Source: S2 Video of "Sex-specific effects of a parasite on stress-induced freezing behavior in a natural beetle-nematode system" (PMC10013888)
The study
The authors expose wild-caught adult horned passalus beetles (Odontotaenius disjunctus, from Athens, Georgia, USA) to mild stressors, time how long they freeze, then weigh, euthanize (ethanol) and dissect them to determine sex and score burden of the nematode Chondronema passali. This parasite lives in the abdominal hemocoel, outside the gut. Burden is scored by eye from 0 (no worms) to 3 (more than 100).

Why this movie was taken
The file has no caption. From the text and the frames, it appears to show the dissection of one beetle, abdomen upward, under magnification. The methods describe removing the abdominal plastron under a stereo microscope to look for worms. Single colour view, no fluorescent markers or stains described. The beetle's sex, burden score and treatment are not given; frame interval, playback speed and scale are not stated. Many frames are duplicates (about 288 distinct of 1620).

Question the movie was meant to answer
What is seen in the abdominal cavity when it is opened, are nematodes present, and is there any visible sign of a host response to them?

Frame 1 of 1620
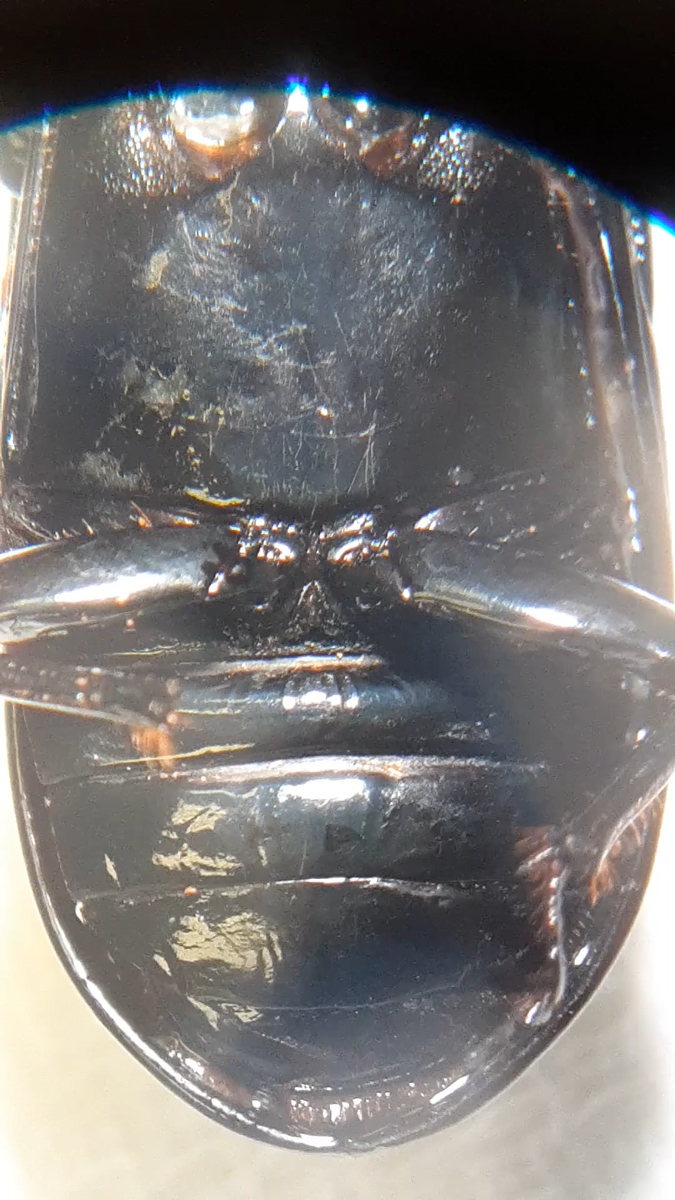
The beetle lies belly up, euthanized according to the methods, and its body wall is still closed. The broad metasternum shields the thorax, the hind legs spread from their coxae behind it, and the overlapping sternites form the abdominal plastron. This sclerotized, melanized cuticle keeps its dark gloss and clean sutures, with no incision or leaking fluid, so nothing inside can be judged yet.

Beneath the plastron is the hemocoel, an open cavity where hemolymph, moved in life by the dorsal vessel, directly bathes gut, fat body, Malpighian tubules, tracheae and gonads. *Chondronema passali* lives in this fluid, outside the gut, where it probably takes up host nutrients and is exposed to circulating hemocytes and the phenoloxidase cascade. In other insects, those defences can enclose parasites in dark, melanized capsules. Opening the plastron will test whether worms are present, how many, and whether they lie free or encapsulated.

The external cuticle gives no clue to infection: the abdomen shows no obvious distension, though rigid sternites could hide a heavy burden. The pale, cracked-looking patches on the beetle's right sternites are probably dried residue or glare on the surface, not worms. A tiny orange bead at one suture could be a mite, common on passalids, but I cannot confirm that.

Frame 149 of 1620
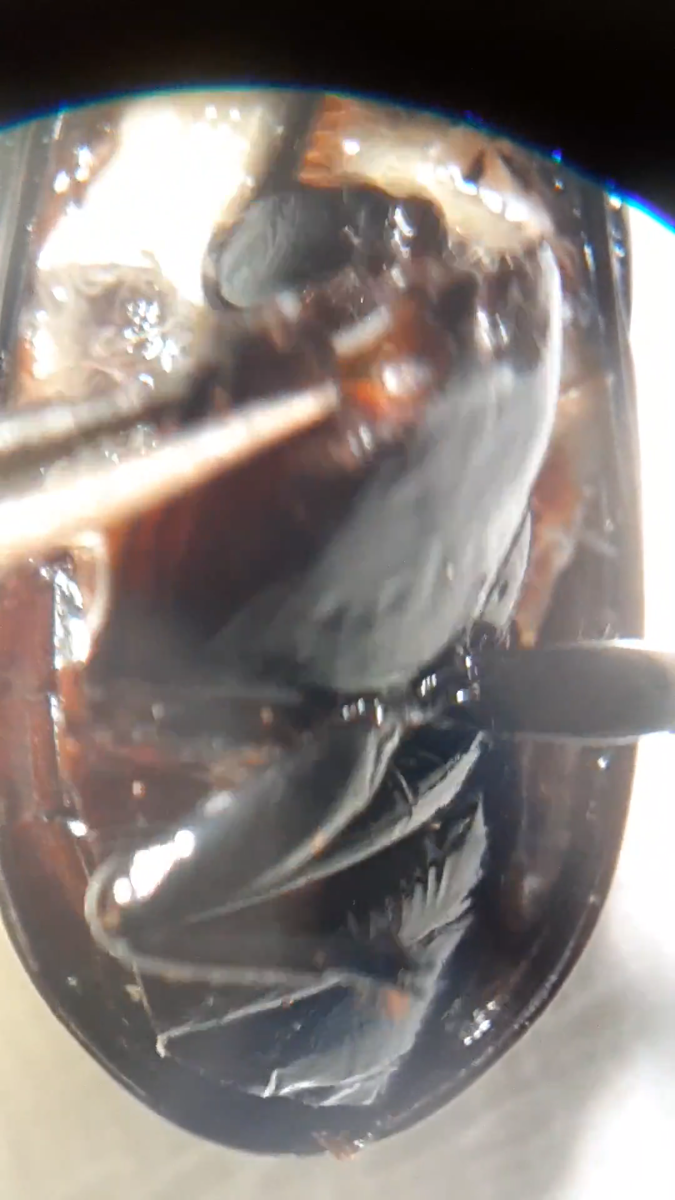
The beetle's body cavity is now being opened. The forceps grip the front of the metasternum, and the ventral plate tilts up from the beetle's right side, carrying the hind legs and sternites with it as a stiff, linked shield. This movement is passive. No cut is seen before the plate lifts, so its margins were probably freed beforehand, and my earlier "still closed" described appearance only.

Beneath the lifted edge, wet, pale tissue appears along the thorax. Its position suggests flight muscle or fat body with air-filled tracheae, though glare bleaches the brightest part. The glistening curled outlines there could be tracheae, torn tissue or worms; blur and their thoracic position leave this open, since *C. passali* lives in the abdominal hemocoel.

The pale sternal patches first move with the cuticle, supporting surface residue or glare rather than worms. The plate still covers most of the abdomen, so neither infection nor melanized encapsulation can be judged yet.

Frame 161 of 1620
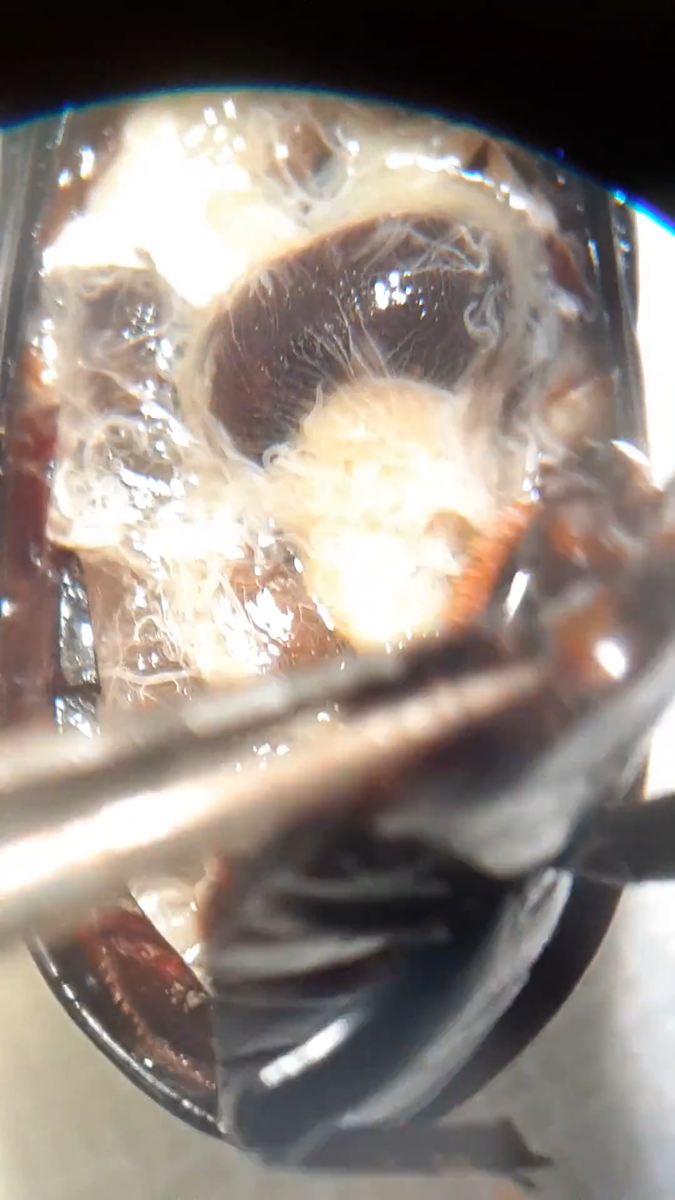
The beetle's hemocoel is now open as the forceps swing the ventral shield toward its left and rear, with the legs passively following. The viscera stay largely in place, so this is exposure rather than gut movement. The smooth, dark loop is probably gut packed with chewed wood, with fine pale tracheae fanning across its wall. In life, these would deliver air directly to the tissue.

The cream, granular mass against it could be fat body, another gut region, gonad or packed worms; glare hides its texture. Branching threads near the beetle's right side are best read as tracheae, since nematodes do not branch. Unbranched curls around the gut could be *C. passali*, but torn tracheae or tubules remain possible. This weakens my earlier argument from thoracic position, because viscera also lie beneath the former metasternum.

No clear melanized capsules are visible; the broad, trachea-covered dark structure fits gut better. The rear abdomen remains partly covered, so neither burden nor host response can be scored.

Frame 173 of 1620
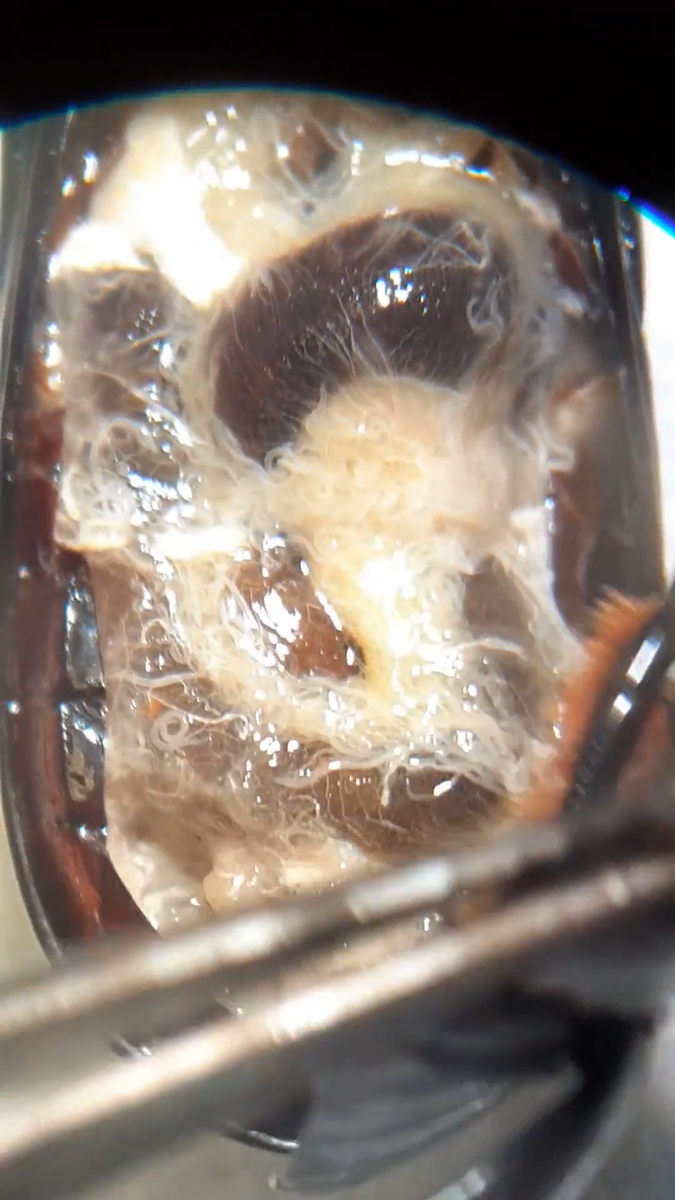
The beetle's abdominal hemocoel is now exposed further back as the forceps draw the ventral shield rearward. The viscera keep their arrangement, and another brown gut loop appears behind the first. Fine, roughly parallel tracheae cross its wall, strengthening the gut reading: in life, each loop would have its own direct air supply.

Around these loops lie many pale, curled threads. Some look unbranched and even in width, and one near the beetle's right body wall forms a neat flat coil. They are probably *C. passali* lying free in the hemocoel, a stronger case than before, though torn tracheae and Malpighian tubules could contribute. The coil holds its shape once uncovered, so I see no independent movement to prove it is a worm.

The cream mass now shows a pitted, fibrous texture, but remains unidentified. No dark capsules or melanized threads are evident, although small or deeper ones could be missed. Burden cannot yet be scored.

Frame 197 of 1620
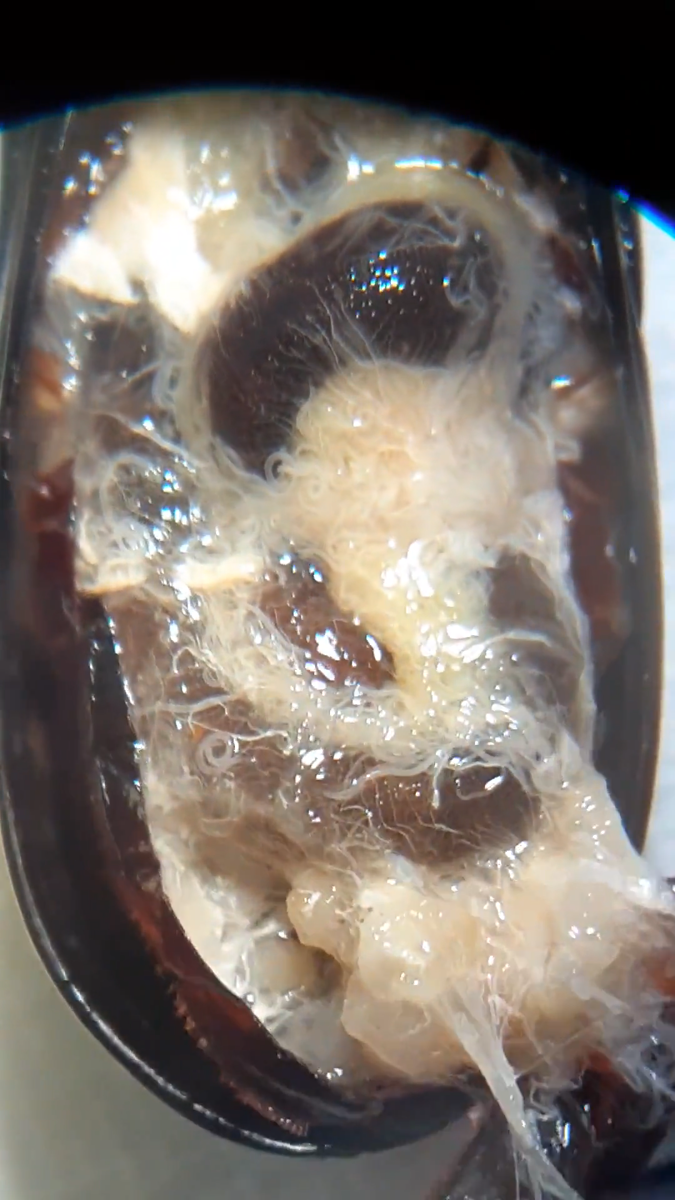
The beetle's rear abdomen is now uncovered, as the ventral shield slides back and the forceps withdraw. Behind the last gut loop sits a cluster of rounded, translucent cream lobes. Their posterior position fits gonad and accessory glands, with fat body possible; they do not settle the beetle's sex.

A pale strand fans out from these lobes toward the displaced plate and lengthens as the shield retreats. It is probably muscle, tracheal bundle or connective tissue under tension: too broad and splayed at its base for a single worm.

The cream mass farther forward now resolves into tight, fine convolutions. Packed nematodes would look like this, but so could folded Malpighian tubules or a crypt-covered gut wall. The flat coil and neighbouring threads stay put, so *C. passali* remains probable rather than proven. If most threads are worms, the burden is high.

No clear melanized capsule appears even here. A few dark specks beside the lobes are too small to identify.

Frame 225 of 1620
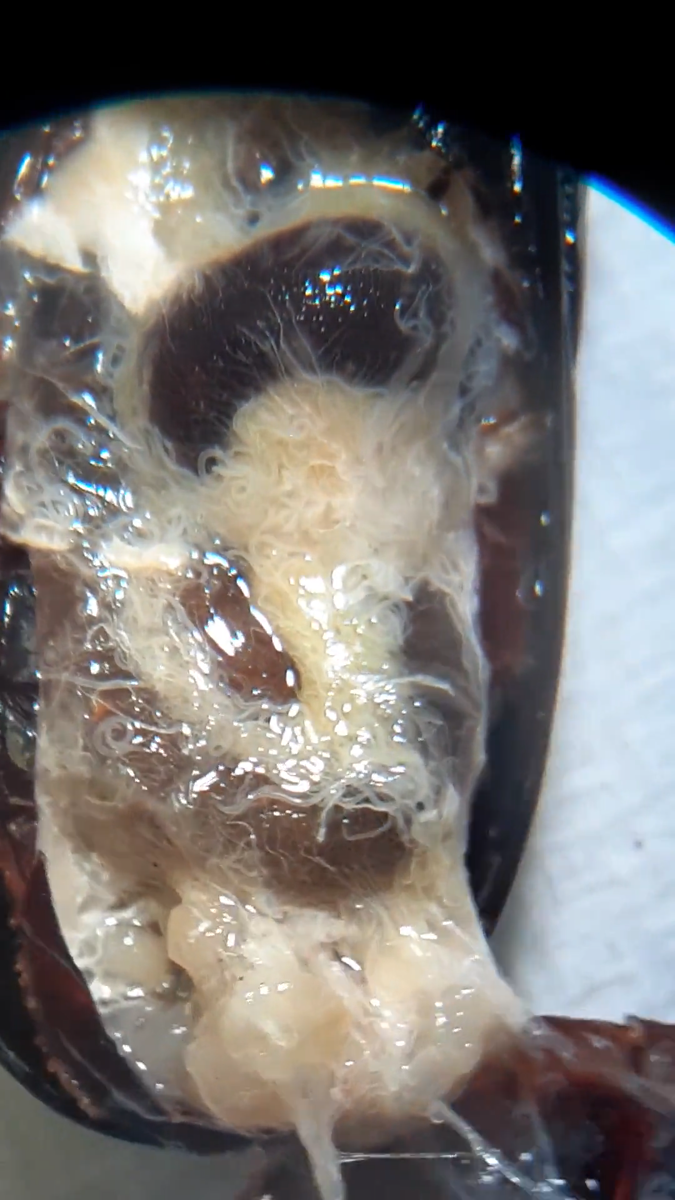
The beetle's abdominal wall slackens along its left side as the ventral shield settles rearward, and the organs recoil only passively. The pale sheet that had been pulled over the last gut loop narrows, so it is probably elastic connective tissue, body-wall lining or muscle. The lobed tissue behind now looks roughly two-sided about the midline, which favours paired gonads or accessory glands without settling sex. The posterior strand stays taut, and a second strand beside it supports stretched tissue rather than worms.

Two kinds of thread can now be told apart on the last gut loop: very fine lines on its wall, probably tracheae, and thicker, smooth, loose curls above it, some with apparent free ends. These curls strengthen *C. passali*, but they keep their shape, so none shows independent movement.

A tiny dark spot becomes visible among the curls at the beetle's left edge. It could be a melanized nodule, gut debris or a tracheal opening; alone it is not evidence of a host response.

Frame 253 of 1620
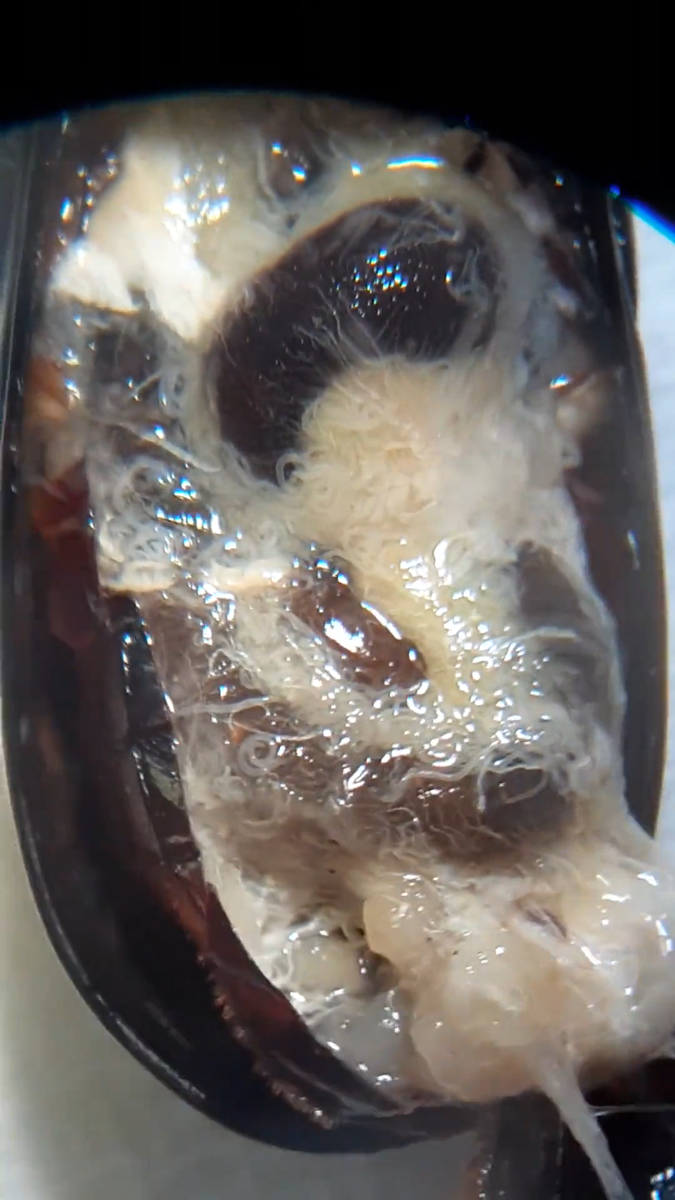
The beetle's organs stay put relative to one another while the whole carcass is shifted and turned slightly, so the gut loops, cream mass and threads travel together without peristalsis. The beetle's right flank comes into view, where the pale, probably cut edge of the soft abdominal wall lies inside a rigid, dark rim that is probably an elytron. A worm-filled hemocoel could therefore be hidden from above as well.

The flat coil near the right wall and the open loop hanging over the last gut loop keep their outlines. Threads that are *C. passali* are thus either still or too slow to show here; ethanol could have immobilized them, but this brief interval cannot tell living worms from dead.

A small brown slit becomes clearer between the posterior lobes early in the interval, then persists. It could be hindgut seen through a gap or a sclerotized genital part; a melanized deposit is possible, but nothing resembles an encapsulated worm. The spots among the left-side curls become harder to make out, so shadows join the possible explanations.

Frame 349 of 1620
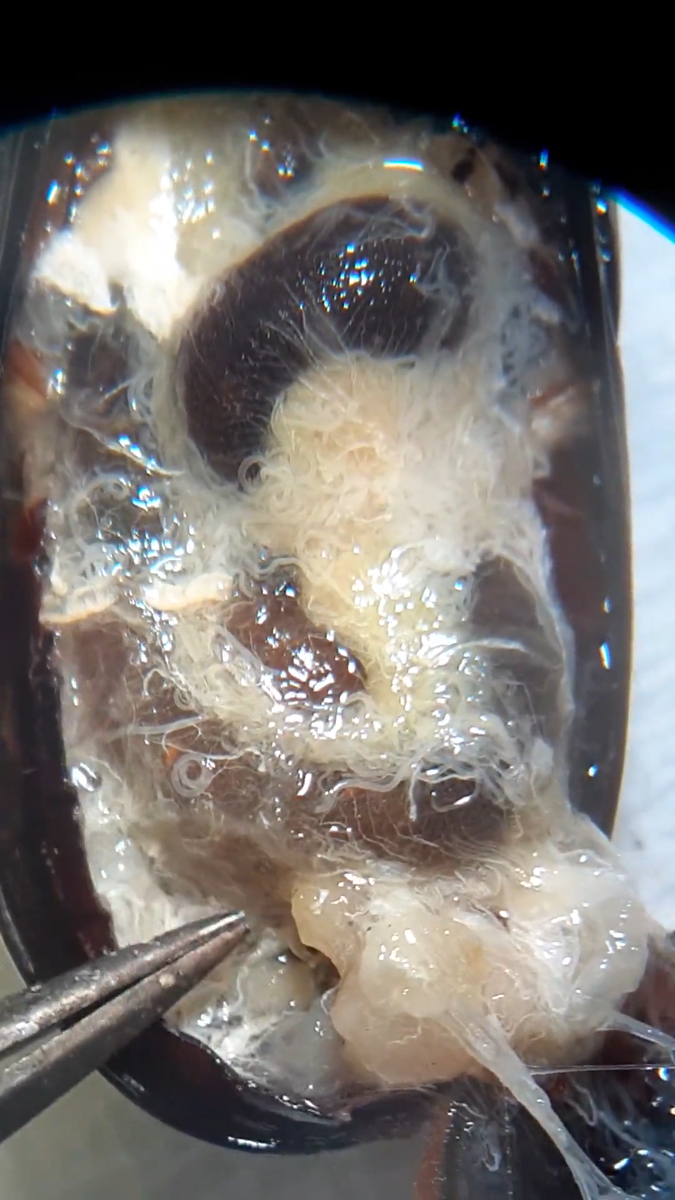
The beetle's soft abdominal wall yields under the forceps while its organs respond only as attached, passive tissue. Before contact, little changes beyond a small shift of the carcass. Once the tips reach the hollow between the last gut loop and the right side of the posterior lobes, the pale right wall spreads outward and covers much of the gap beside the rigid rim. The flexible wall and its attachment to the viscera probably explain this.

The flat coil and the nearby loose curls keep their outlines despite this disturbance, with no writhing or recoiling. They remain probable *C. passali*, but their stillness fits either ethanol-immobilized worms or inert host threads.

The brown slit between the posterior lobes shrinks to a small dark spot as the lobes are displaced. This favours a fold or gap over a solid melanized deposit. No encapsulated thread is evident, and the worms' identity and number remain unconfirmed.

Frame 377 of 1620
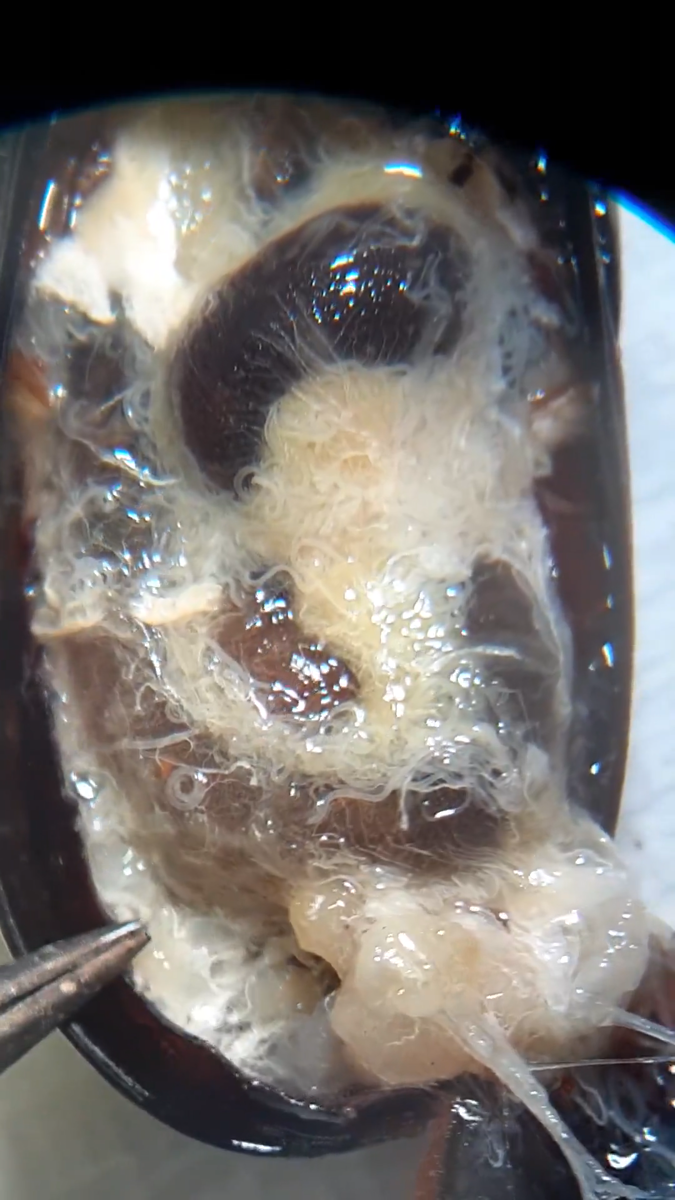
The beetle's right abdominal wall behaves as soft, elastic tissue. As the forceps leave the hollow beside the posterior lobes, the wall slips slightly inward toward the flat coil. It then spreads outward again once the tips settle on its margin. The last gut loop and posterior lobes barely shift, so the pull acts mainly on the wall.

With the tips gone, white, ragged tissue lines the angle between wall and lobes, with a rounded cream body at its inner edge. This is probably fat body mixed with torn wall muscle and tracheae. Fat body stores the beetle's fat and glycogen and makes many hemolymph proteins, so hemocoel worms might draw on its products, but its condition cannot be judged here.

The flat coil and nearby threads keep their outlines throughout, so they remain probable but unproven *C. passali*. The dark patch beside the lobes looks like a shadowed gap, and no melanized capsule is evident in the newly exposed tissue.

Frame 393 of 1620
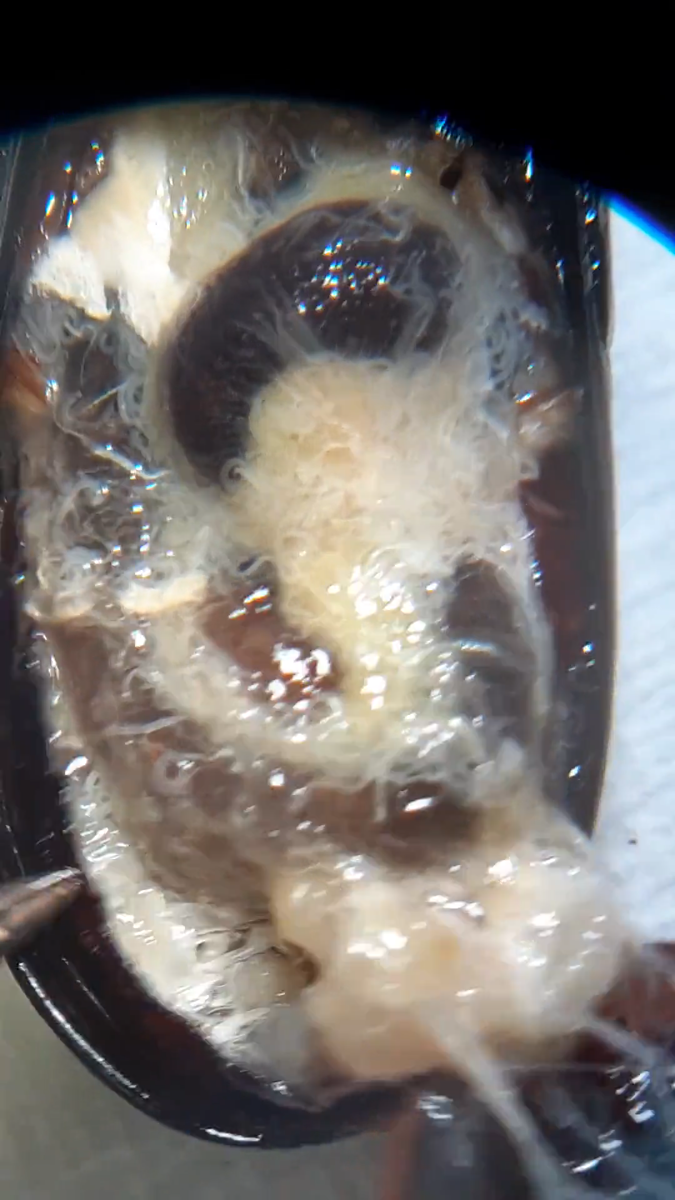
The beetle's right abdominal wall stays spread against the rigid rim while the forceps rest on it, then begins to draw inward as the tips slide off at the end of the interval. It therefore recoils elastically as soon as the load is released, although blur hides how far it has moved. The posterior lobes briefly lean over the gap beside them and then uncover it again, which fits passive tissue shifting with the carcass.

Two round, grey-centred spots are now clearer on this pale lateral wall, one near the coil and one beside the lobes. They could be spiracles, whose valves admit air to the tracheae in life, but bubbles or small tears are possible.

The flat coil stays closed and pale. The small orange fleck beside it does not enclose it, so it gives no evidence of melanization. The coil's stillness still leaves *C. passali* probable but unproven.

